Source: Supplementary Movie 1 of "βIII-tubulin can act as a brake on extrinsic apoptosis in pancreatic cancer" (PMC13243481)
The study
The authors silence the microtubule protein βIII-tubulin in human pancreatic ductal adenocarcinoma cells and test what this does to cell survival and to death receptors, the surface proteins that bind ligands such as TRAIL.

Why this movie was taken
To follow one TRAIL receptor, death receptor 5 (DR5), in living cells. MiaPaCa2 cells stably express GFP-tagged DR5 (green). Left panel: cells given non-silencing control siRNA (ns-siRNA). Right panel: βIII-tubulin siRNA (βIII-Tub siRNA). No added TRAIL is mentioned for this movie. Imaging began 48 h after transfection, by total internal reflection fluorescence (TIRF) microscopy with a 63x objective, which is used here to visualise the cell membrane. There is no separate membrane, nuclear or cell-death marker. Images were taken every 25 s for about 50 min; the printed clock runs from 0 to 51 min. Scale bar 10 µm, drawn in the right panel only.

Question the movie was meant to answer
How is DR5-GFP distributed in control and βIII-tubulin siRNA cells, and how do its distribution and the shape of the cells behave over time?

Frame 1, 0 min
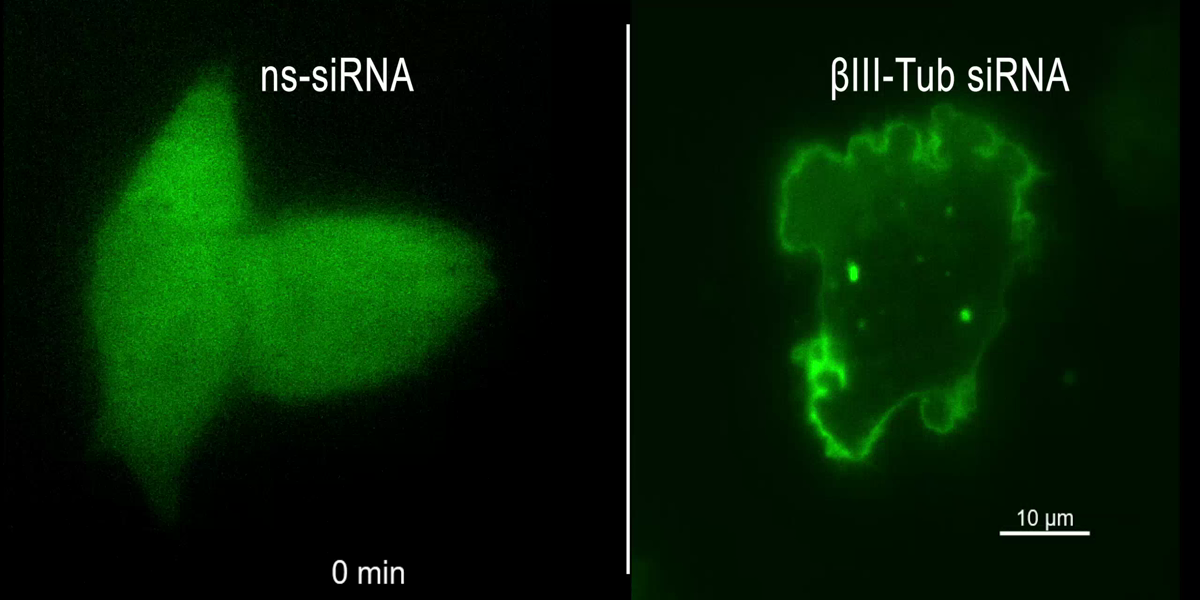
DR5 is a transmembrane death receptor. In other work, TRAIL clusters it so that FADD and caspase-8 assemble and start apoptosis, and dense clustering can also trigger this without ligand. Microtubules carry many new membrane proteins to the surface, but DR5 also binds tubulin itself: in other cancer cells, disrupting microtubules or silencing α-tubulin raised DR5 at the surface rather than stranding it inside (PMC6298406). βIII-tubulin is one isotype of these microtubules, and silencing it left the microtubule network of MiaPaCa2 cells structurally intact while raising their apoptosis (PMC4385848). So the experiment asks whether losing it changes where DR5 sits and how the cell holds its shape, with no TRAIL reported as added.

At 48 h after transfection the two conditions already differ. The two adjoining control cells are spread, with mostly smooth, tapered outlines, and their DR5-GFP is diffuse, with no rim or clusters. That could be receptor spread evenly over the basal membrane, or an internal pool reached by imperfect TIRF. The βIII-tubulin-silenced cell concentrates DR5-GFP along a scalloped edge, strongest in a few folded lobes, and holds several compact puncta, probably receptor clusters or endosomes. Folded membrane could itself brighten the edge, and the panels' display scaling may differ, so the pattern is safer to compare than the amount. The lobes could be ruffles or blebs; only their movement will tell, and they do not yet show that the cell is dying.

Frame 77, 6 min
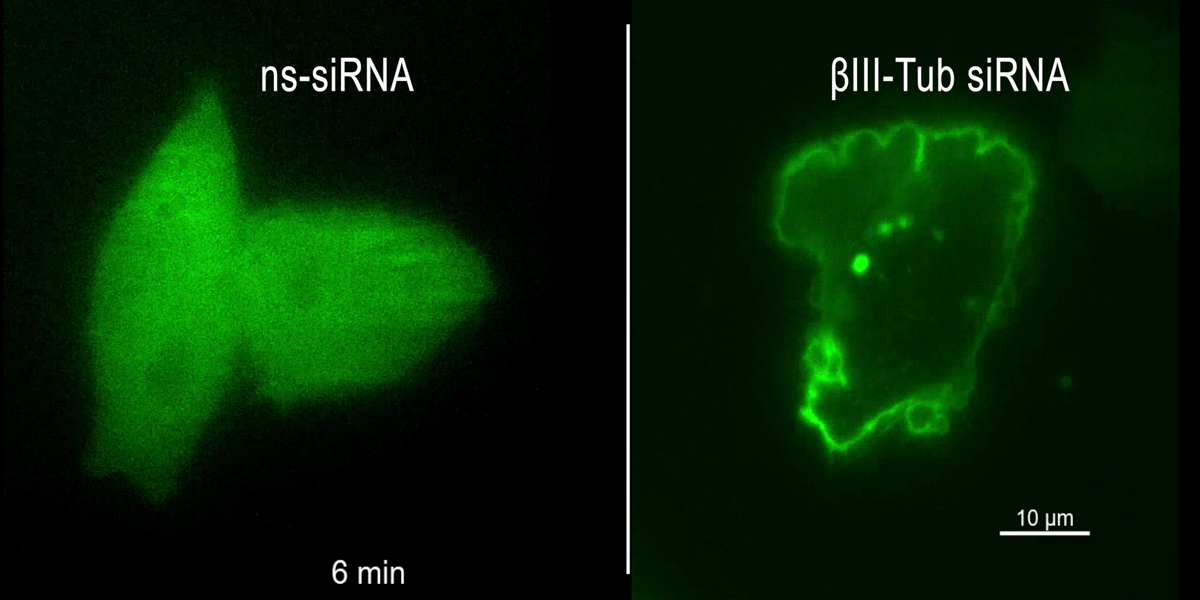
The βIII-tubulin-silenced cell is blebbing, which settles the earlier question about its lobes. Small rounded bulges come and go within about a minute, such as one on the upper flank at 5 to 6 min, while a larger one on the lower margin stays ballooned from about 1 to 4 min before giving way to smaller ones. DR5-GFP outlines each bulge, so the rim is most likely plasma-membrane receptor carried on the moving surface. In other cells, blebs form when actomyosin pressure lifts membrane off the cortex, and retract over 1 to 2 min as actin reassembles (PMC4632591). Depolymerising microtubules can cause blebbing through GEF-H1 and Rho (PMC7339229), but βIII-tubulin silencing leaves the MiaPaCa2 network structurally intact (PMC4385848), so that link needs a subtler change than microtubule loss. The cell body keeps its width. Blebs like these occur both in living cells and in early apoptosis, so they do not decide between the two.

Its DR5 puncta also change: one dims early, a bright one fades and returns, and several gather nearby, consistent with endosomes moving in and out of focus.

The control cells keep diffuse DR5 and do not bleb; their tapered tips shift only slightly, as in ordinary edge remodelling.

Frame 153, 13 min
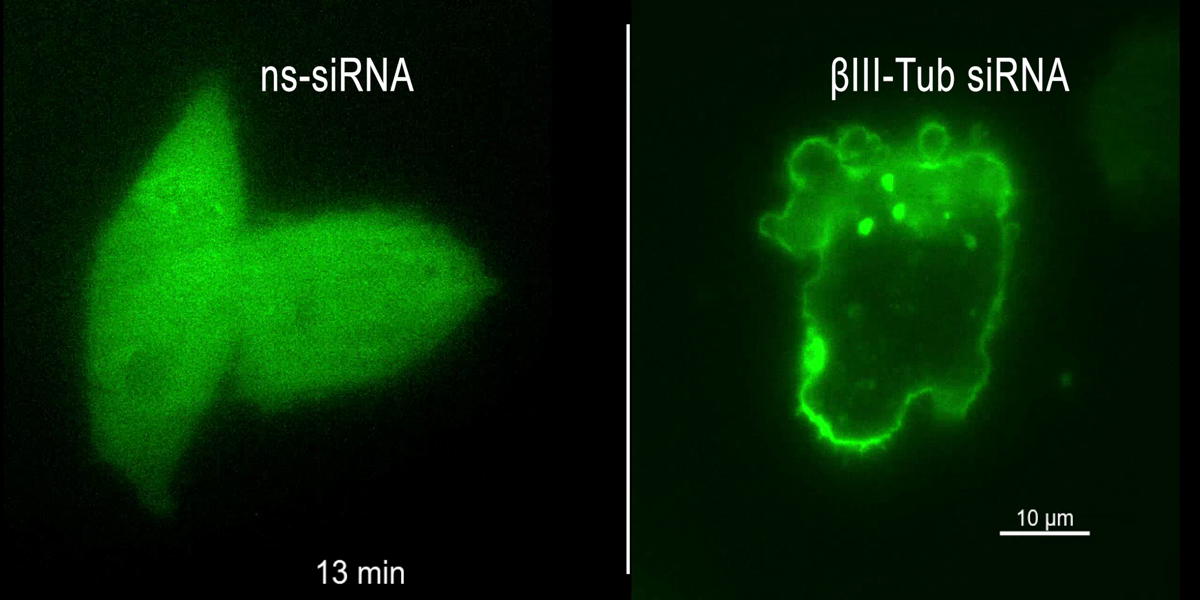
The βIII-tubulin-silenced cell is now blebbing most strongly at one end, where its broad lobes break into a row of small bulges and, by 13 min, a few rounded blebs. The corner lobe there swells, splits and refills over about 2 to 3 min, so blebs recur at the same place, probably where the membrane-cortex link is weak or contractility is high. Blebbing is not confined to that end: on one flank a single hollow bleb grows from about 7 min to roughly 3 µm across and retracts by about 12 min, a slow cycle beside the 1 to 2 min retraction described in other cells (PMC4632591). The shoulder behind the row draws in by about 2 µm while the flank below it moves outward, so any contraction is local. The opposite end loses its small blebs and keeps a smooth, DR5-rich rim.

From about 9 min, a haze of DR5-GFP builds behind the blebbing margin, and by 13 min three large puncta lie beside it. The haze could be folded membrane or an internal pool pressed toward the coverslip; gathering or fusing endosomes could explain the puncta. Neither shows new receptor delivery or death signalling.

The control cells still do not bleb. One re-extends its tapered ends and shows a few faint DR5 spots, so its receptor is not wholly uniform, and a rounded area near its lower end becomes dim, probably an organelle that excludes DR5.

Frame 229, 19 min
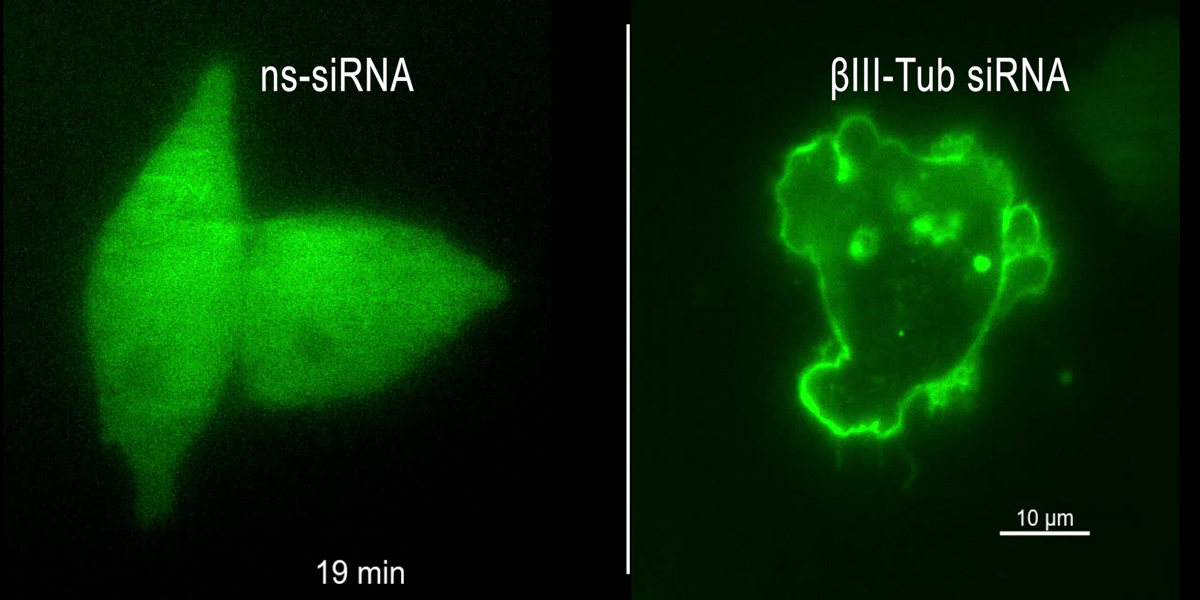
The βIII-tubulin-silenced cell now blebs at a further site, so its surface instability is spreading around the edge. A small bulge appears high on the flank at about 14 min and becomes a cluster of DR5-outlined blebs that persists to 19 min, with new bulges probably forming as older ones retract. At the original site, the corner lobe breaks into small blebs near 17 min and refills by 18 min.

The opposite end also folds and blebs again, then rounds into a DR5-rich lobe as the body behind it narrows by about 4 µm, which fits continued cortical contraction. Thin threads beyond this end are probably retraction fibres still stuck to the substrate, though filopodia are possible.

The DR5 haze thins into patches, so it was reversible, and several of these patches collect at one place inside the cell. One large punctum swells by 18 min and then looks ring-like, and a smaller ring shows briefly at 14 min, suggesting receptor on the walls of large endosomes or a membrane fold. None of this establishes apoptosis.

The control cells stay joined, with diffuse DR5, no blebs and only slow extension of their tips.

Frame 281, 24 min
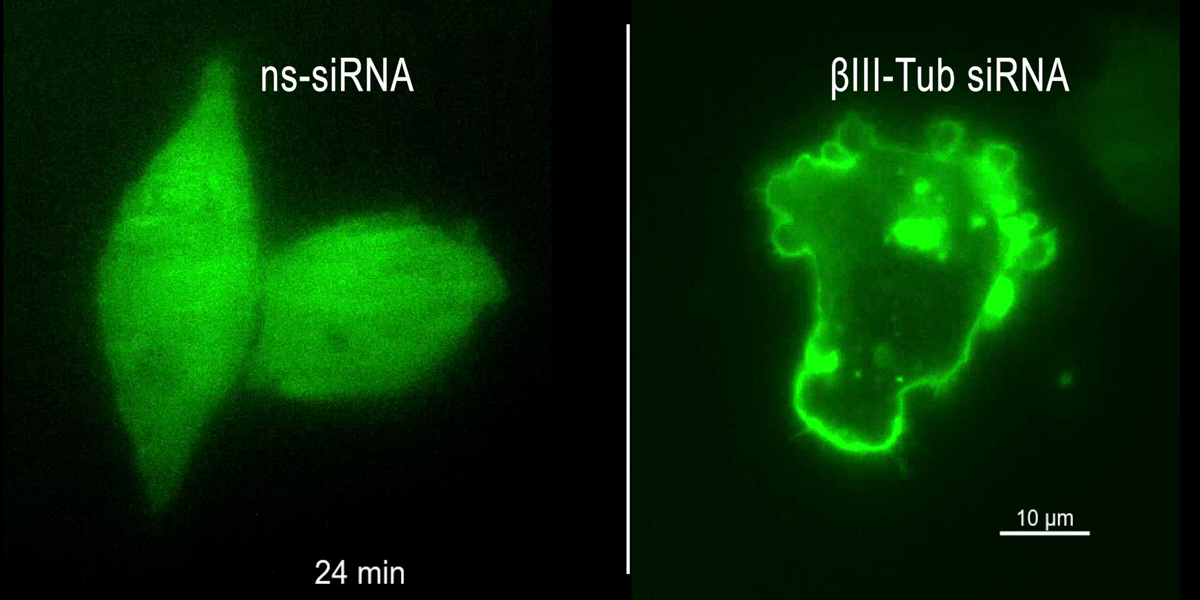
The βIII-tubulin-silenced cell is now packing DR5-GFP into dense patches, both inside and at its edge. Its internal spots gather into one compact mass by 22 min, which then brightens and roughly doubles in extent, probably as endosomes or Golgi-derived membranes cluster; without an organelle marker, a membrane fold remains possible. Smaller puncta come and go, and the ring-like one drops from view at 20 min, with a bright body flashing up at its place a little later, more like a vesicle crossing focus than one breaking down.

The paired flank blebs keep their DR5 outlines until about 22 min, outlasting the earliest ones. By 23 min one has filled with signal, and by 24 min the site holds smaller blebs beside a dense patch. This fits retracting membrane crumpling together. A similar patch appears at the neck of the rounded lobe at the opposite end. A static speck outside the cell stays equally sharp as both patches brighten, so these are probably local changes rather than a shift of focus. Dense DR5 need not be signalling DR5, and the cell remains in one piece.

The control cells keep diffuse DR5. One briefly rounds its tip into a small knob, possibly a minor bleb, while its neighbour becomes more oval and their contact shortens.

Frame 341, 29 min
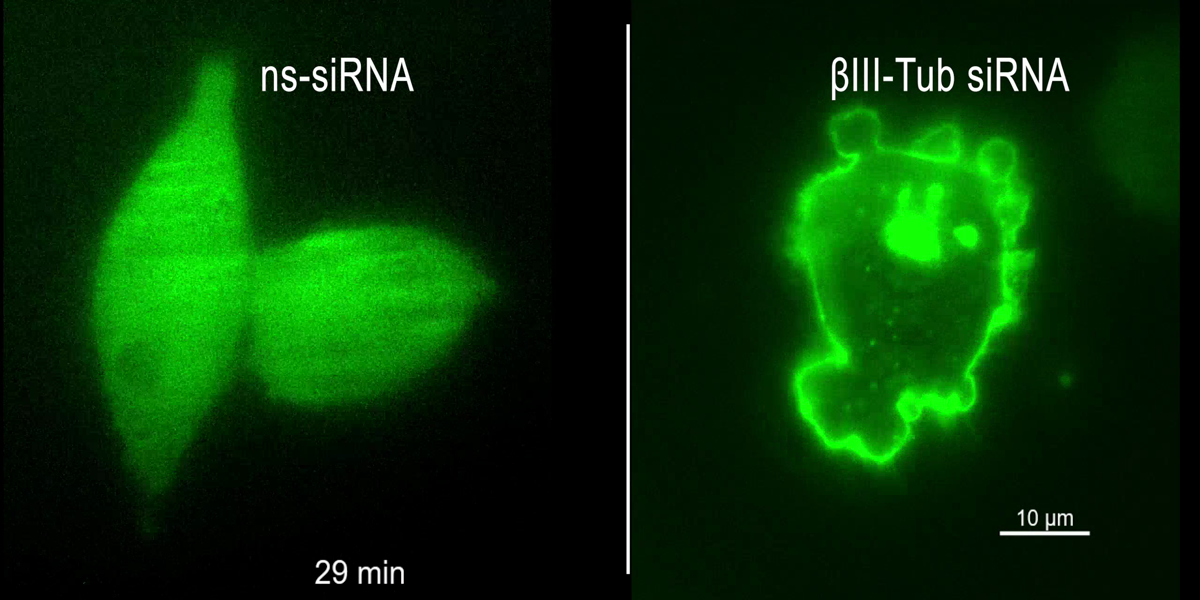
The βIII-tubulin-silenced cell now separates two kinds of dense DR5-GFP: edge patches that come and go with membrane movement, and a perinuclear-like internal mass that stays. Its large corner lobe shows the edge cycle: it swells until 26 min, pinches into a necked bleb, collapses into a bright clump by 27 min, spreads as a dense crescent at 28 min, then leaves a smoother margin at 29 min. This strengthens the crumpled-membrane reading. The patch at the opposite lobe's neck also disperses by about 26 min, while the flank patch gives rise to a bleb that later shrinks, so these patches probably store folded membrane for reuse rather than being fixed receptor clusters.

The internal mass broadens and puts out short projections, with a round body lasting beside it from 25 min, consistent with clustered endosomes or Golgi membranes. New folds form beside the opposite lobe, yet the cell stays intact.

The control cells keep diffuse DR5 and only extend and withdraw fine tips.

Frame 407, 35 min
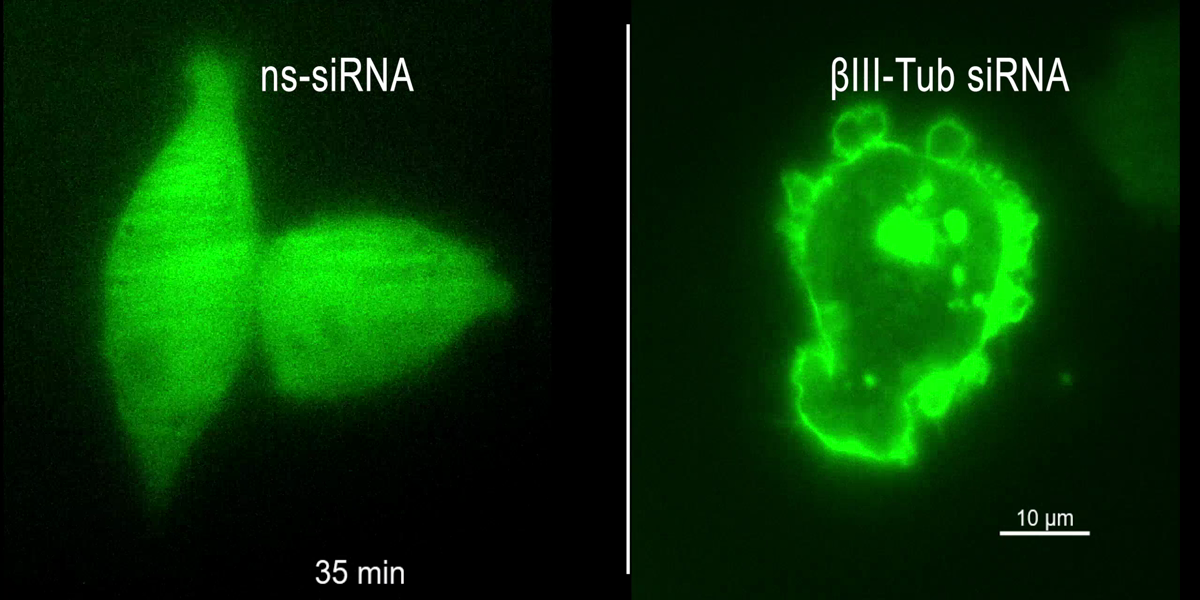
The βIII-tubulin-silenced cell is now blebbing around most of its edge, and its surface membrane turns over fastest on one flank. There a dense DR5 patch enlarges by 31 min, sits beside a hollow bleb at 32 min and swells into a clump that reaches into the cell. The clump is gone by 33 min, as the margin next to it fills into a dense band fringed with small bubbly blebs that lasts to 35 min. This again fits folded membrane being gathered and released, passing along the edge. Small blebs also form on the opposite flank from 30 min, while two on the upper margin are present throughout, so some either stall or refill in place.

The patch beside the lower lobe stays dense from 31 to 35 min, though a hollow bleb opens within it, so not all edge patches disperse as quickly as I suggested.

The internal DR5 mass remains, with its round neighbour. From 33 min, where the clump had reached inward, puncta line up between the mass and the active flank. They may be endosomes carrying membrane inward, but their direction is unclear.

Both control cells keep diffuse DR5 and show only modest tip and contact remodelling.

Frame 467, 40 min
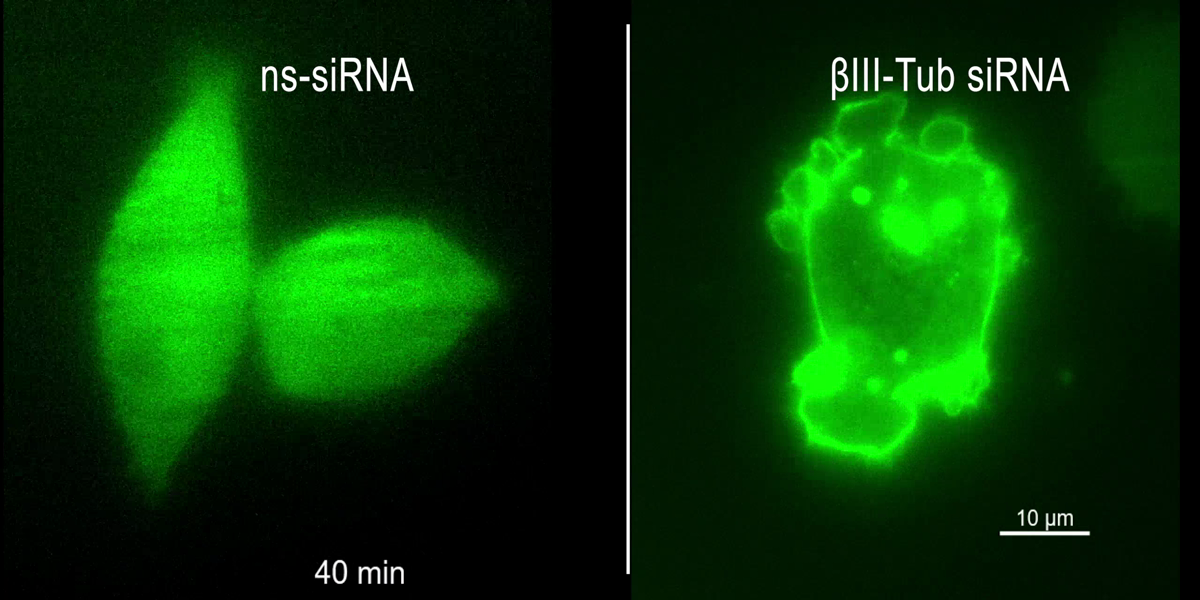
The βIII-tubulin-silenced cell is calming one flank while membrane piles up elsewhere. The flank that was bubbling at 35 min draws its blebs into a dense DR5-GFP band by 37 min, which thins to a nearly smooth rim by 39 min. That sequence fits retracted membrane being flattened or internalised as the actin cortex is rebuilt, and thin threads left outside are probably retraction fibres. A small bulge at 40 min suggests the repair is not permanent. Meanwhile the opposite flank grows a cluster of hollow blebs, so instability has moved rather than ended.

At the lower lobe's neck, the open fold fills with DR5 by 37 min, facing the older patch across a constriction, probably membrane crumpled by local contraction.

Inside, the puncta near the calming flank gather into one round body at 36 min. By the next image a similar body lies about 4 µm further in, against the mass's round neighbour, and by 37 min the two form one elongated body with roughly their combined area. This fits inward movement and fusion of endosomes, although 25 s gaps leave the identity unproven.

The once dark centre of the cell is also brightening, by over a third since 35 min. A dim neighbour at the field edge changes little, so this is not simply brighter imaging. Receptor spreading over the basal membrane, the base settling onto the glass, or deeper light could explain it.

The control cells keep diffuse DR5 without blebbing; one tapers its tip.

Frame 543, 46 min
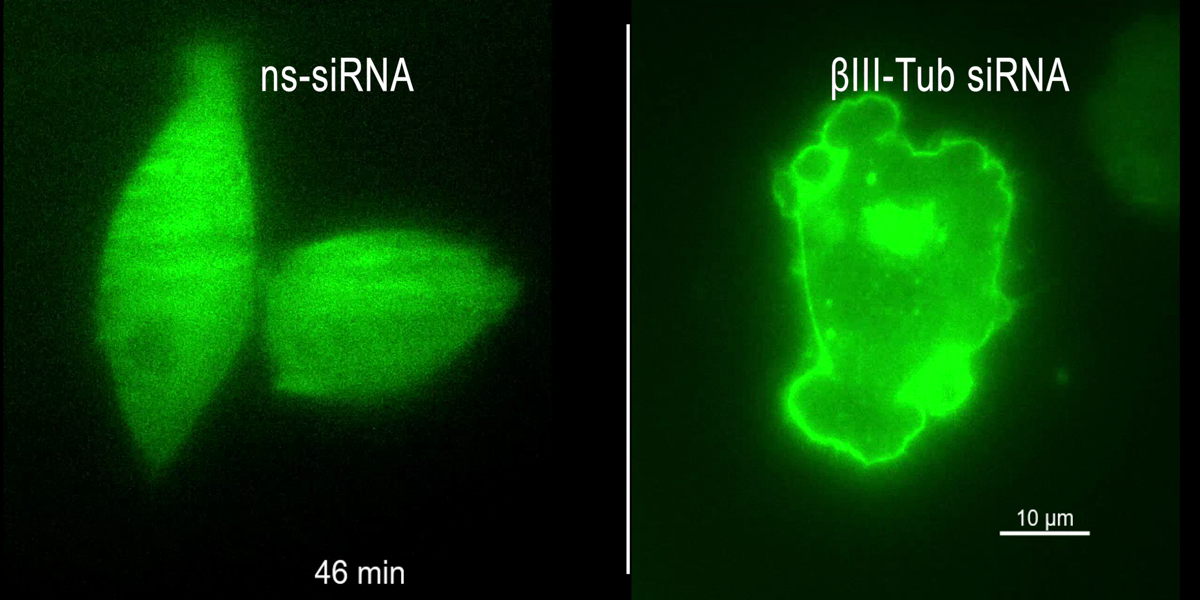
The βIII-tubulin-silenced cell is releasing folded membrane at its lower neck while its calmed edges become unstable again. The two facing DR5-GFP patches spread into a dense band across the neck by 42 min. One side then thins to a rim by 45 to 46 min as the lobe opens more broadly into the cell body, while the other stays dense. This fits local relaxation that unfolds membrane on one side, though a change in contact with the coverslip could contribute.

One bleb on the upper margin is gone by 42 min, leaving a nearly straight edge with fine threads, probably retraction fibres, beside a larger lobe that remains. By 46 min that edge bulges again, so smoothing was only a pause in the cycle. The recently calmed flank also blebs at 41 min, then flattens.

The internal mass loses its round neighbour in steps. The neighbour shrinks and blurs at 42 min, a larger oval body flashes up at its place at 43 min, and by 44 min this has given way to ring-like pieces and separate puncta; the mass then broadens by 45 to 46 min. That looks more like a large vesicle or fold breaking up, or passing through the focal zone, than a simple merger.

The cell's centre has brightened by almost a fifth since 41 min while the dim neighbouring cell is nearly unchanged, so the contrast between rim and base keeps falling. The cell remains intact.

The control cells keep diffuse DR5 and do not bleb.

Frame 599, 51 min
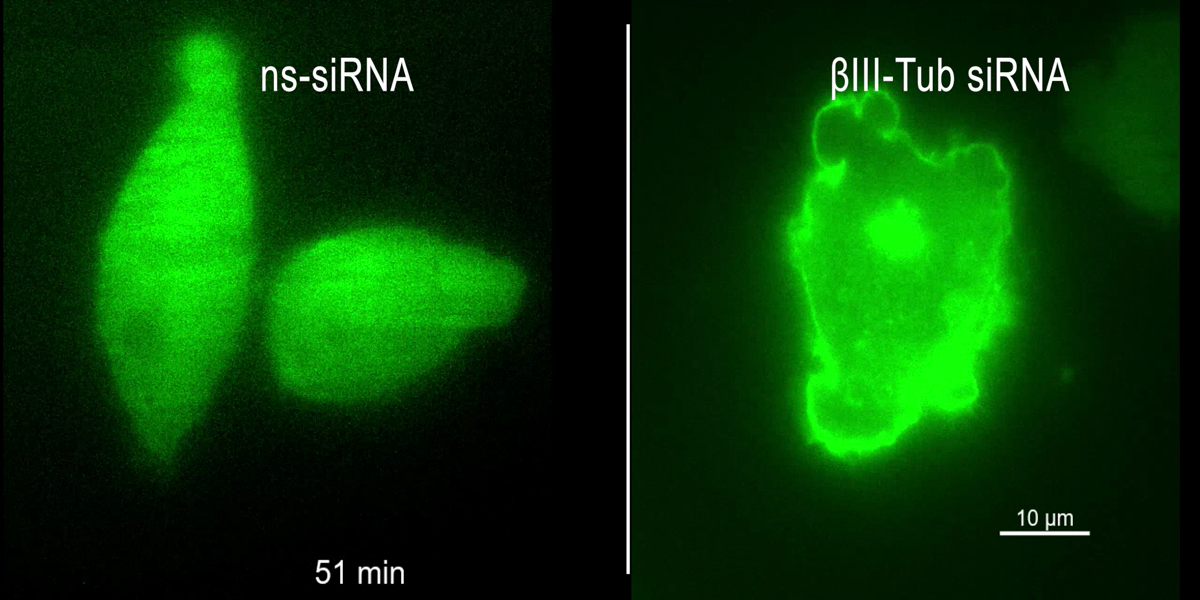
The βIII-tubulin-silenced cell completes a full bleb cycle on one flank while membrane accumulates on the other. The hollow blebs on the upper flank fill with DR5-GFP by 47 min, merge into a dense patch by 48 min, spread inward at 49 min and leave a thin rim by 50 min. This is the clearest support yet for blebs retracting into folded membrane that then flattens or is partly internalised.

The patch that had stayed dense at the lower neck extends up the flank as a broad band by 50 min, while the lobe beside it shrinks and its rim thickens. The side that had thinned stays thin, so the two sides of the neck are behaving independently, with contraction probably gathering membrane on only one.

The internal mass becomes compact but persists, and a ring-like body appears only at 49 min, probably a vesicle crossing focus. The centre is now about as bright as the lobes, so rim and puncta stand out far less than at the start; spread receptor, closer basal contact and deeper light remain possible reasons.

The control cells keep diffuse DR5. One rounds a tip into a knob, and a dim gap now runs along their contact. After 51 min the silenced cell still blebs without fragmenting. The movie shows sustained surface instability and DR5 redistribution in one cell. It does not show death, nor does it rule out early apoptosis.

